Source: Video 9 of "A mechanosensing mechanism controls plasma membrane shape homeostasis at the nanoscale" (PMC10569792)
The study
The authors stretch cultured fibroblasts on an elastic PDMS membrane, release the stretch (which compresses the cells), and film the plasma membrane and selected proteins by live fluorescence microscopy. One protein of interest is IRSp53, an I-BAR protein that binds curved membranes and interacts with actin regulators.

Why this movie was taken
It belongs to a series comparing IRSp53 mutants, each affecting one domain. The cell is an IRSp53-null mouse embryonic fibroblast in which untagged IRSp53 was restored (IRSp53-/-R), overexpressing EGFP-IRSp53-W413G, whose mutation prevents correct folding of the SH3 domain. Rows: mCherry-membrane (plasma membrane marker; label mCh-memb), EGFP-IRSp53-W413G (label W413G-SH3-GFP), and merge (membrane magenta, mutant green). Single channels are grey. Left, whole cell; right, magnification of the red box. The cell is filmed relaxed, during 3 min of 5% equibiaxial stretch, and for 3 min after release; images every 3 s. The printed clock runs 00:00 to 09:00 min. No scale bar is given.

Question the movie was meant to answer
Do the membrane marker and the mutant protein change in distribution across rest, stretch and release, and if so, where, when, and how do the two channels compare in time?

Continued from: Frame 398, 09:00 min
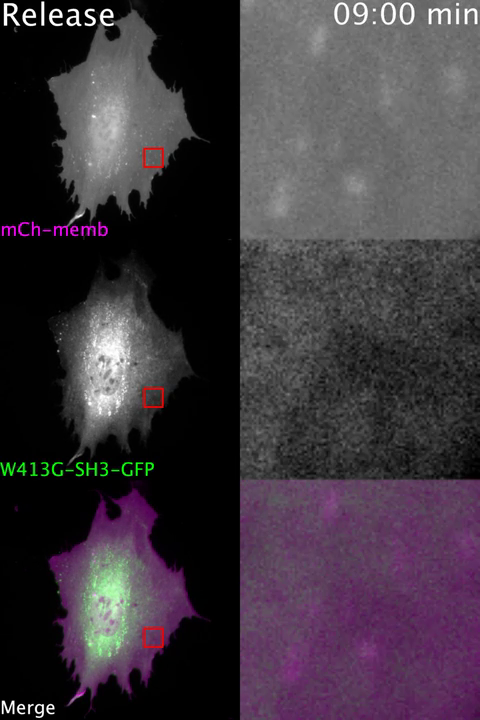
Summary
A fibroblast must match its plasma membrane area to its footprint. Stretch uses up slack membrane, and release leaves an excess that must be stored and then resorbed. From 00:00 to 02:00 this cell was at rest, with even lamellar membrane. By 03:00 its footprint had grown by about 6%, and it held the stretch to 05:00 without resolvable folds. At 06:00, the first image after release, it had shrunk by about 10%, back near its resting outline, and bright membrane spots dotted the lamella. They are probably reservoirs formed by passive buckling, as in other mouse fibroblasts [PMC4490354]. Most stayed in place and dimmed slowly and unevenly, with weak ones generally fading first. One grew a tail from 07:42, whose middle was lost by 08:36, leaving a stub and a lasting separate spot. A few dim buds remained at 09:00, so recovery was incomplete. The SH3 mutant stayed concentrated around the nucleus. It showed transient patches and stronger streaks during stretch, and weak signal at the buds from the first image after release. Actin, which probably drives resorption, was not labelled.

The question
Largely answered for this cell. The membrane marker clearly redistributes: even at 00:00 and 05:00, in discrete spots across the lamella by 06:00, and mostly faded by 09:00. The mutant changes in the same places and at the same time, but weakly. Averaged over about 120 new lamellar buds, its signal rises from nothing at 05:00 to about 4% above its surroundings at 06:00 and about 5% at 06:12, then declines to about 2% by 09:00; membrane contrast goes from about 8% to 11% to 2%. Single buds flicker near the noise, and none shows sustained enrichment, though the side-tip bud's mutant signal rose between 06:06 and 06:33. Weak I-BAR binding cannot be separated from cytoplasm filling the buds. Much of the early fall in overall mutant brightness is a background change seen outside the cell too. In the wild-type movie of this series, the protein appears at buds with similar average contrast (about 6%), and a mutant labelled as I-BAR-defective also gives spots, so this movie does not show that SH3 loss prevents arrival. What differs is recovery: pooled bud contrast halves by about 06:33 in the wild-type cell and about 07:05 here, where some remains at 09:00. One cell each, with untagged IRSp53 present, cannot establish the cause.

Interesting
1. The mutant's adhesion-like streaks, a few faintly visible at rest, strengthen and multiply under stretch (03:00), then weaken by 05:00 without loss of overall mutant signal. It might join loaded adhesions without a folded SH3 domain. Low confidence, since focus may have changed at stretch. Test: TIRF with paxillin and a free-EGFP control during stretch.

2. A bud extends a thin tail that lengthens until 08:12 and then loses its middle by 08:36, leaving a separate spot that still persists at 09:00. Some membrane may leave by tubulation rather than flattening. The tail is clear and carries no detectable mutant, but its mechanism and whether it truly broke are uncertain. Test: faster three-dimensional imaging with actin or dynamin markers, and their inhibition.

3. Initial brightness does not predict a bud's lifetime. The side-tip bud, among the brightest at 06:12, loses about 80% of its contrast by 09:00, while a dimmer one away from the side tip loses only about 30%. Local cortex might set resorption rate. Good confidence in the difference, low in the cause, with few buds. Test: track many buds with an actin reporter and Arp2/3 or formin inhibitors.

